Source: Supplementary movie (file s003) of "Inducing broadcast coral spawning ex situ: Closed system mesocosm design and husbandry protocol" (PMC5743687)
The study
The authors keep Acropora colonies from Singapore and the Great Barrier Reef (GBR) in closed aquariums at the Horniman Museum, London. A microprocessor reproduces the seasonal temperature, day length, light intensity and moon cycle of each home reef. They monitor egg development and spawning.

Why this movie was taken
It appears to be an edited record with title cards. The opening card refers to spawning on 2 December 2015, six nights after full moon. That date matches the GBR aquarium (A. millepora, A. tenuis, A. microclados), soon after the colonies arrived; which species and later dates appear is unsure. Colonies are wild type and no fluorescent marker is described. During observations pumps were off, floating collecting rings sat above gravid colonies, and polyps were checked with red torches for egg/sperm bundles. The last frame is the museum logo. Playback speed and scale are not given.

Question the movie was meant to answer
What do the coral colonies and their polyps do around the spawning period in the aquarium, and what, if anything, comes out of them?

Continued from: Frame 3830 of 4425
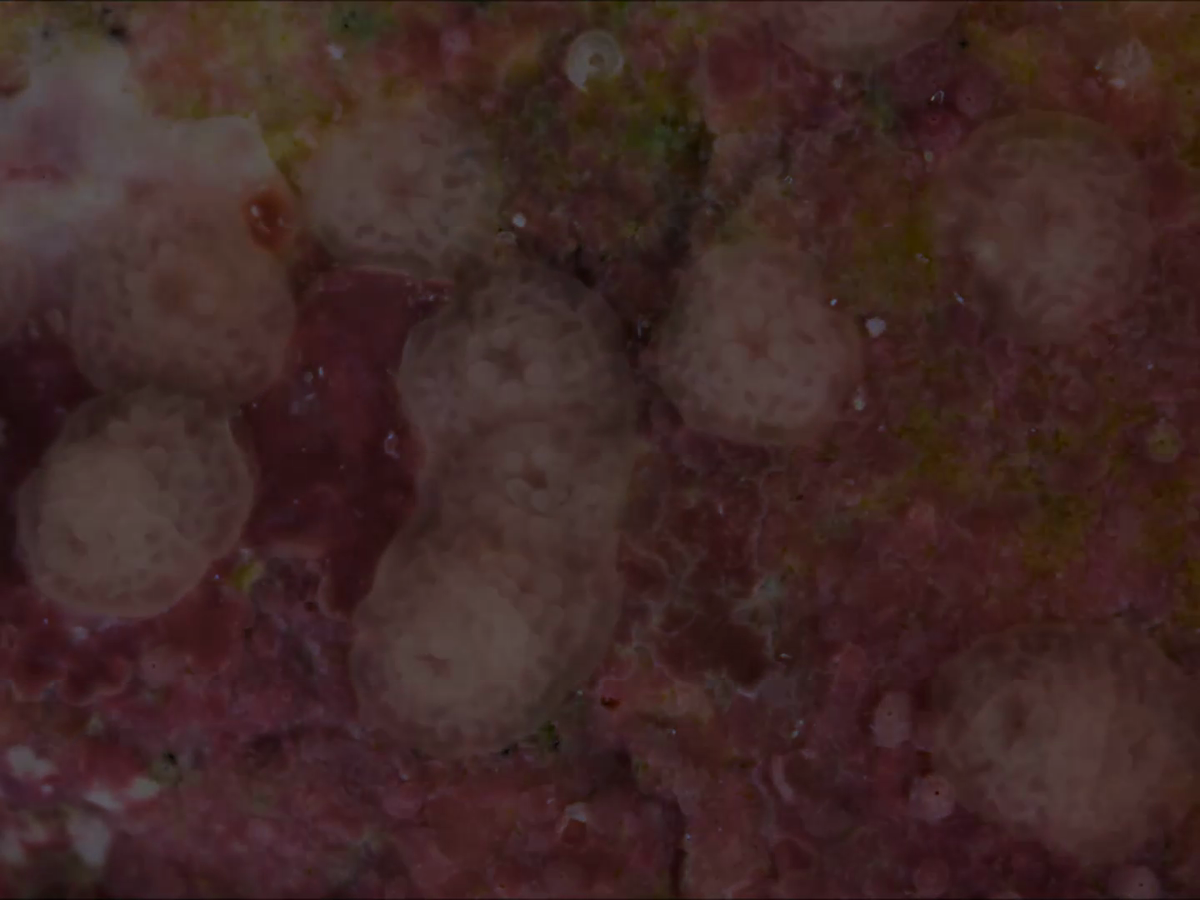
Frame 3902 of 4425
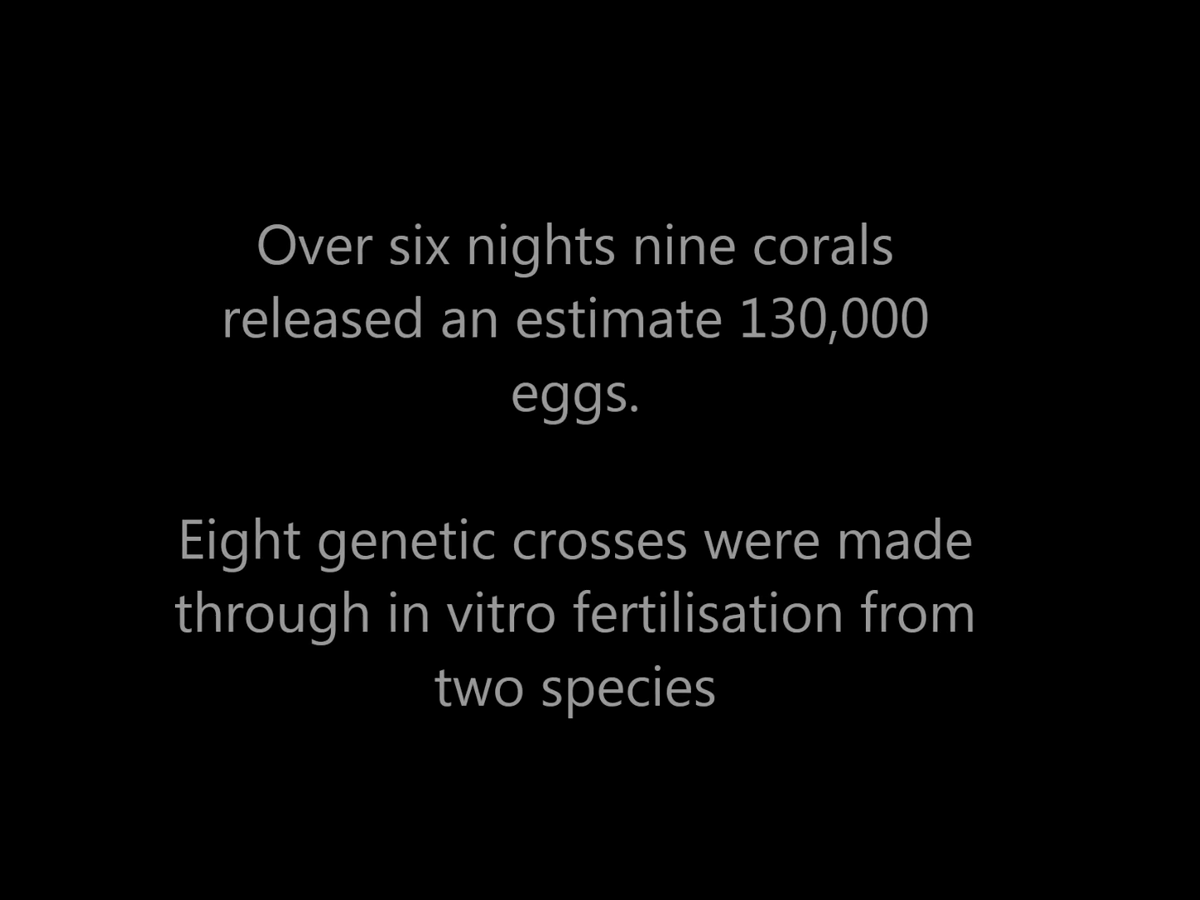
No new behaviour is shown as the primary polyps fade out, but the closing card gives the scale of the spawning: nine corals released an estimated 130,000 eggs over six nights. That averages about 14,000 eggs per coral, though individual colonies may have differed greatly. If the magnified bundle, with at least eight eggs, is typical, the total needs at most about 16,000 bundles.

Six nights also qualifies the synchrony seen earlier. Neighbouring colonies can release together on one night while the group as a whole is staggered, probably because colonies or species differ in ripeness, or because some spawn on more than one night. The card does not say which, or whether the nights were consecutive.

Eight crosses from two species support the earlier suspicion that two species appear, without naming them. Most crosses were probably between colonies of one species, but hybrid crosses are not excluded. The card gives no fertilization or survival rates.

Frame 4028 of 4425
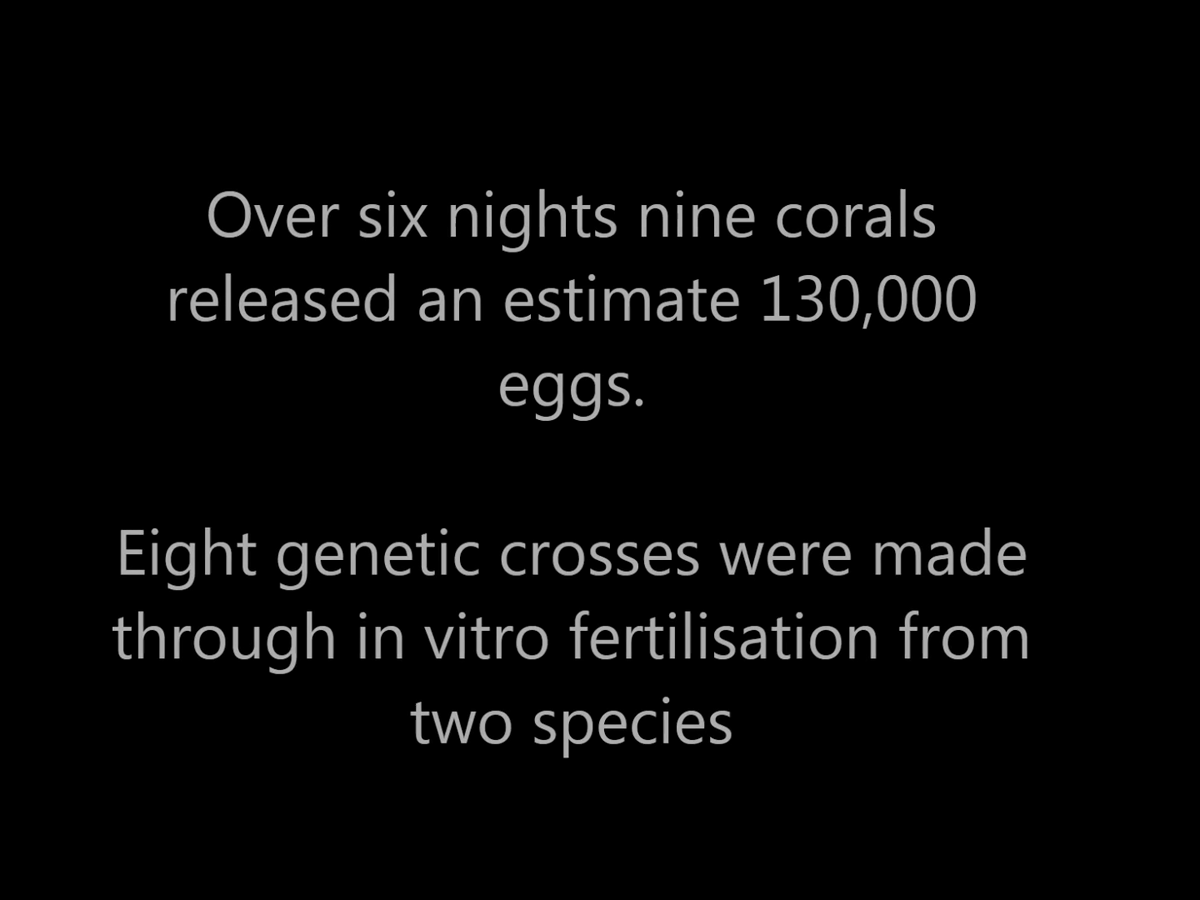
The corals show nothing new here: the same summary card stays up and begins to fade, with no colony, embryo or polyp in view. The biological record therefore still ends with the pale primary polyps on the rock.

The card counts output at the start of the life cycle, eggs released and crosses made, and says nothing about how many offspring passed each later step. The film shows that at least some embryos divided, some larvae swam and some settled, but it cannot link those individuals to particular crosses or give the fraction lost between stages. In other Acropora, losses are heavy during early development and after settlement, so 130,000 eggs probably yielded far fewer polyps. Whether these polyps later took up algae, budded and grew into colonies is also left open.

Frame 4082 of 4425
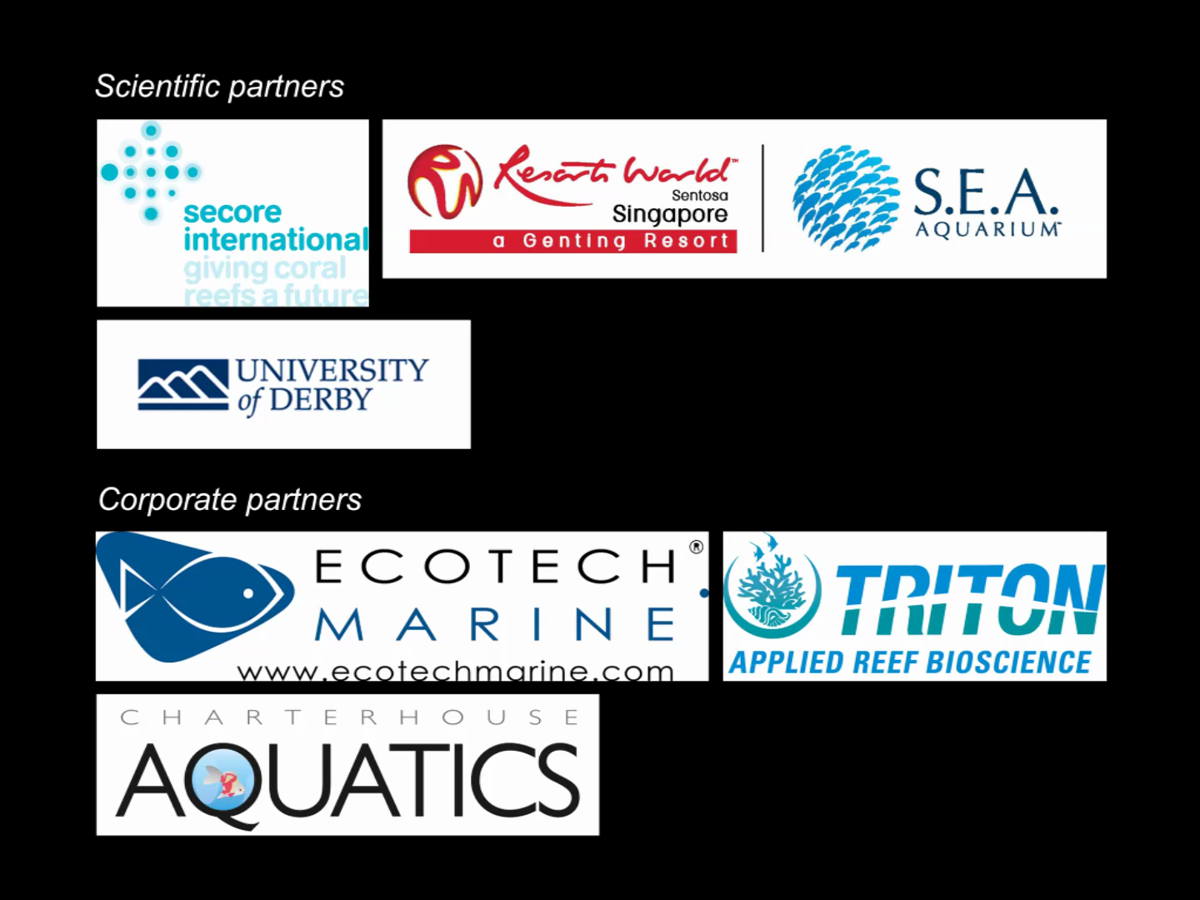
The corals show no further activity: the summary card fades out and a list of scientific and corporate partners replaces it, with no colony, embryo or polyp in view. The biological evidence still ends with the pale primary polyps.

The list includes a Singapore aquarium, but that does not show that these colonies came from Singapore: the film's opening card presents a Cairns pilot aimed at spawning in step with the Great Barrier Reef, and the early-December date agrees. The two crossed species remain unnamed.

The central conclusion is therefore unchanged. Colonies in the aquarium released buoyant egg-sperm bundles, and handled gametes were followed by dividing embryos, swimming larvae and settled polyps. Without a comparison group, the film cannot show which reproduced cue, such as temperature, day length or moonlight, was needed for that spawning.

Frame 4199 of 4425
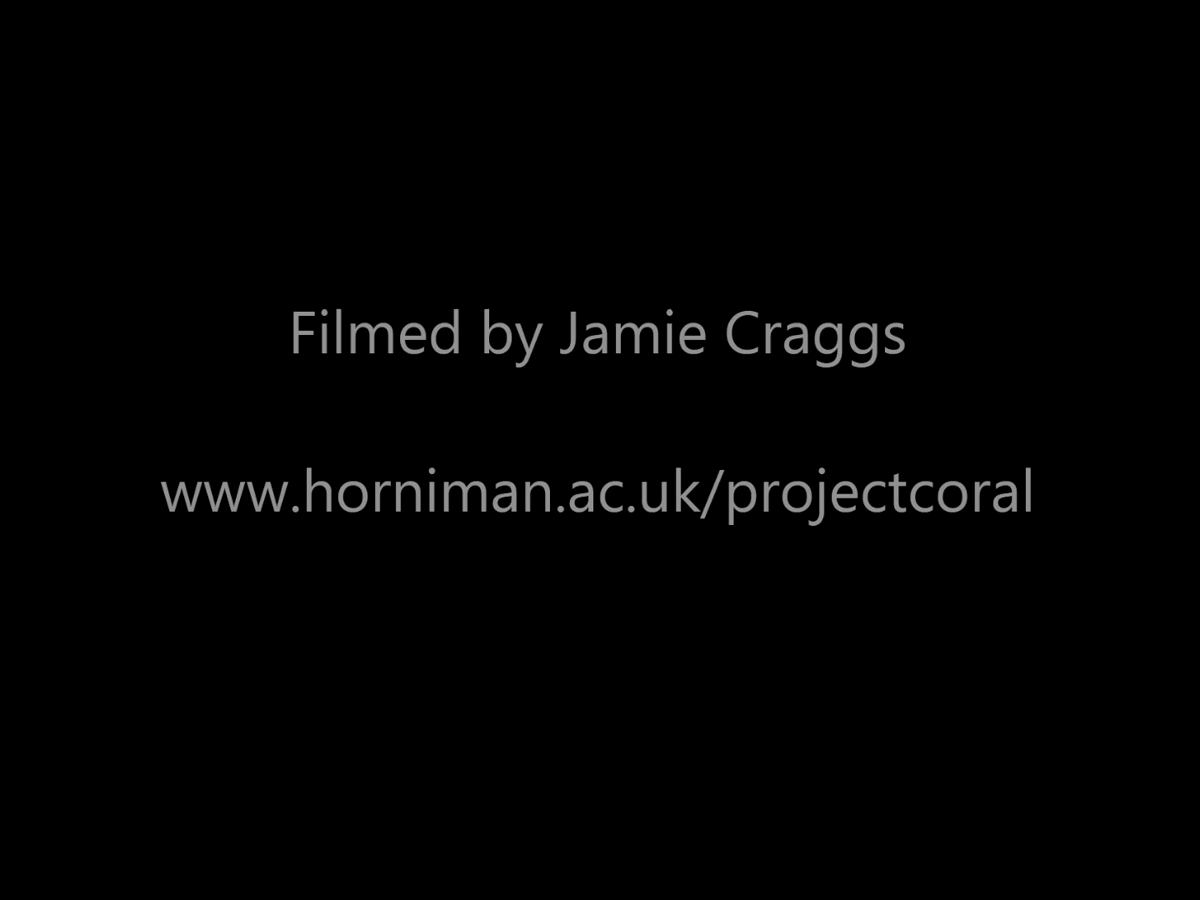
The corals do nothing further here: the partner list gives way to a filming credit and the Horniman project address, with no colony, gamete or larva in view. The credit ties the film to the museum's coral project but adds no evidence about species, reef of origin or survival, so the pale primary polyps remain the last living stage shown.

What the film leaves open is whether the life cycle closes in the aquarium. For that, the settled polyps would have to gain algal symbionts, bud into branching colonies and ripen eggs and sperm of their own under the artificial seasons and moonlight. In other Acropora, reaching that size and maturity usually takes several years, far beyond the few days of development captioned here.

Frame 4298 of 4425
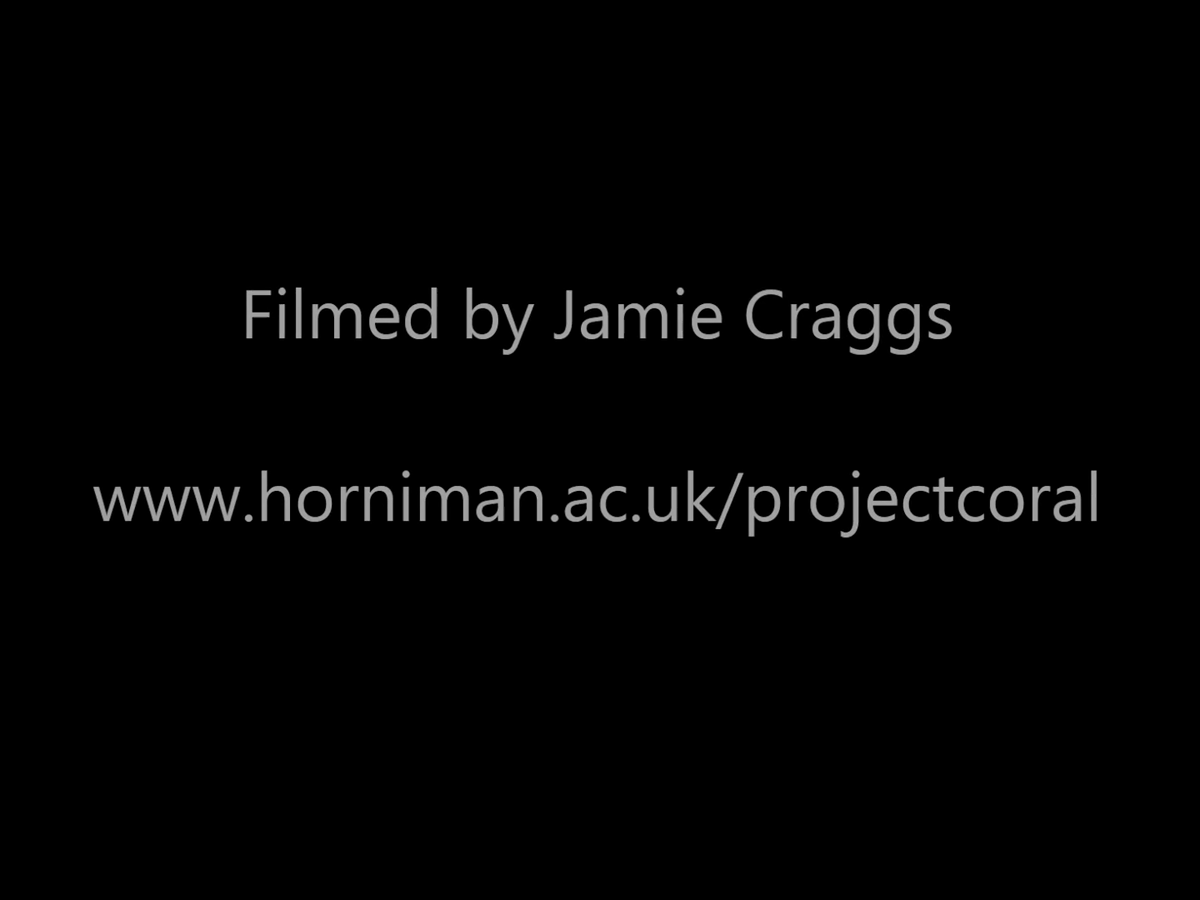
The corals show no change here: the same filming credit stays up and then begins to fade, with no colony, gamete, larva or polyp in view. The pale primary polyps remain the last living stage shown.

The film also never returns to the adult colonies after release, so it cannot show whether their polyps were fully emptied or how well they recovered. In other Acropora, spawning does not end a colony's life; the same polyps usually start a new set of eggs some months later and ripen them for the next season. For these newly arrived Great Barrier Reef colonies, that next cycle, grown entirely under the aquarium's seasons and moonlight, would test the artificial cues more fully than the spawning filmed here.

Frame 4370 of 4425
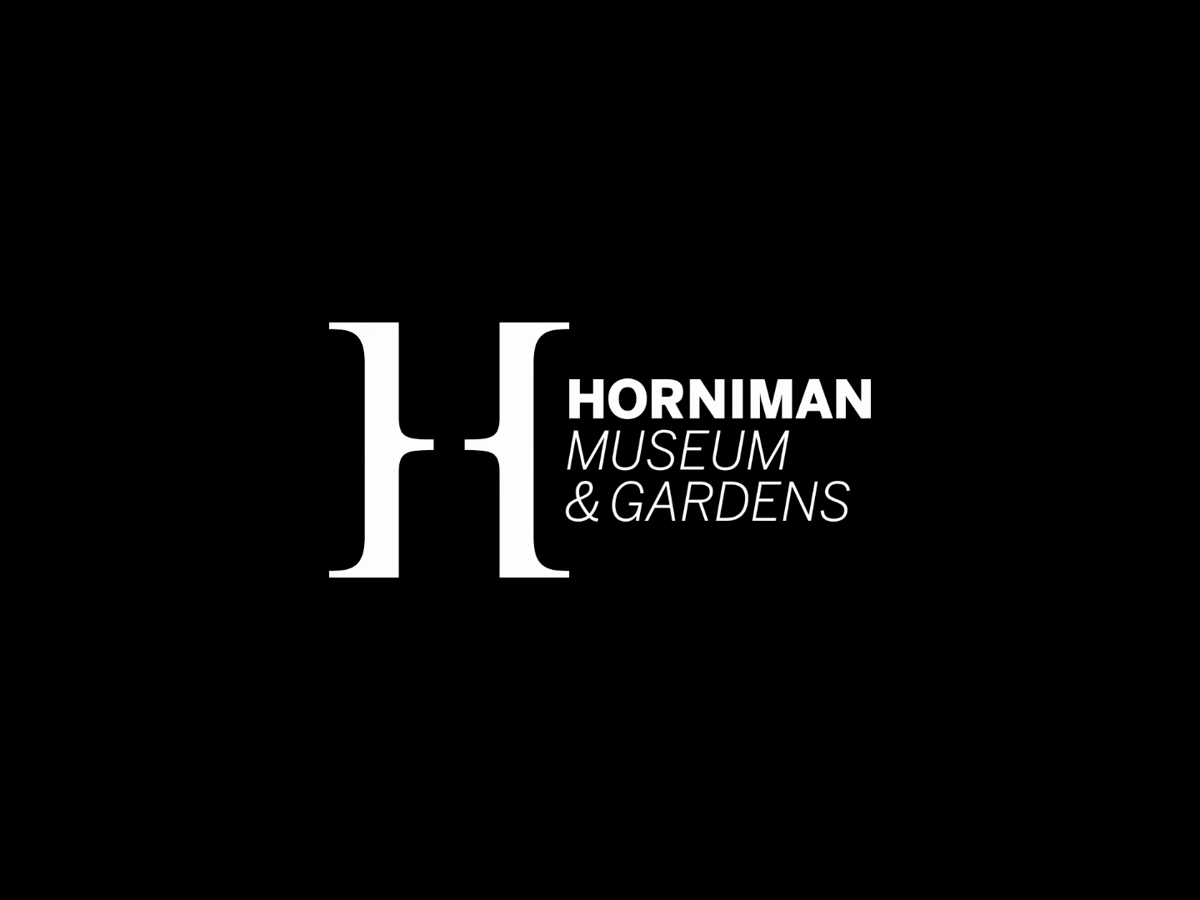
The corals do nothing further: the filming credit fades out and the museum logo closes the film, so the pale primary polyps remain the last living stage shown.

Taken whole, the film answers its question directly. Polyps of several Acropora colonies let go of intact, buoyant egg-sperm bundles, sometimes from neighbouring colonies at once, and the bundles gathered at the surface. At least two bundles stayed on their polyps while others rose, probably held at the mouth, and one appeared to lift off beside a corallite. People then separated and mixed gametes, and dividing embryos, swimming planulae and settled polyps followed. The weakest links are expulsion through a mouth and sperm entry, neither of which was resolved; release is otherwise inferred from free bundles, and fertilization from cleaving embryos. Because each later stage was shown after cuts, the sequence demonstrates that aquarium-spawned gametes can probably reach settlement, but not how often, or which lunar, light or temperature cue set the night.

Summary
Each *Acropora* colony is a group of connected polyps that package eggs and sperm into buoyant bundles. The opening cards present a 2015 pilot with Cairns marked, aimed at spawning in step with the Great Barrier Reef, and date first spawning to 2 December 2015, six nights after full moon (by 329). From frame 455 bundles hang above the branches, and by 581 most free ones rise and collect at the surface while one stays seated on a corallite. Colonies differ in intensity (986, 1148), but two neighbours release together while a third, of different form, shows no stream (1589). Most bundles stay intact into the surface raft (1715), so packaging probably limits sperm dilution until gametes from different colonies can meet.

People then separate eggs from sperm (2129), show a bundle of at least eight eggs (2264) and mix gametes by repeatedly inverting a vial (2588). A probable sperm cloud touches an egg (2597). By 3110 most eggs have become cleaving embryos, followed by prawn chips and then rounded embryos; the caption gives four days overall. Swimming planulae follow (3443), then pale primary polyps on rock (3830). Cuts hide the true intervals. The final card reports an estimated 130,000 eggs from nine corals over six nights (3902).

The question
The movie answers mostly: clearly for what comes out, less so for what polyps do. Colonies release many intact, floating bundles, sometimes together with a neighbour (455, 581, 1148, 1589), and these gather at the surface (662, 1715). The magnified bundle contains eggs within a cloudy mass that is probably sperm and mucus (2264). A few polyps hold a bundle, probably at the mouth, while others rise, and one bundle appears to lift off beside a corallite (581, 986). Some polyps keep tentacles extended while their colony releases (986, 1148). Expulsion through a mouth is never resolved. Cleaving embryos (3110) indicate viable gametes, but sperm entry is unseen. Without controls, the film cannot identify the cue; the film places the population at Cairns, but the species remain unconfirmed.

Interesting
1. In the pigmented-tip colony, clusters and chains of bundles hang almost still while single bundles climb past (2129), and slower bundles elsewhere trail threads (581). Mucus probably tethers or weighs them down, which would delay delivery to the surface and so loosen synchrony there. The stalling is clear; its cause is likely but not seen. Macro filming with mucus staining, or cutting the threads, would test it.

2. One branch's burst seems to come from low down, while its upper corallites hold no visible bundles (1148). Fertility may follow polyp age, or the upper polyps may already be spent. Confidence is low to moderate, because drift from behind is possible. Sectioning or decalcifying polyps along branches before spawning would show where eggs are, and continuous filming would show which polyps release.

3. Three primary polyp mouths share one outline (3830). Larvae may have settled together and fused into a chimera, which could raise early size and survival. Confidence is moderate, since budding could look the same. Filming from settlement and genotyping each mouth would distinguish them, and tracking fused and single polyps would test the benefit.

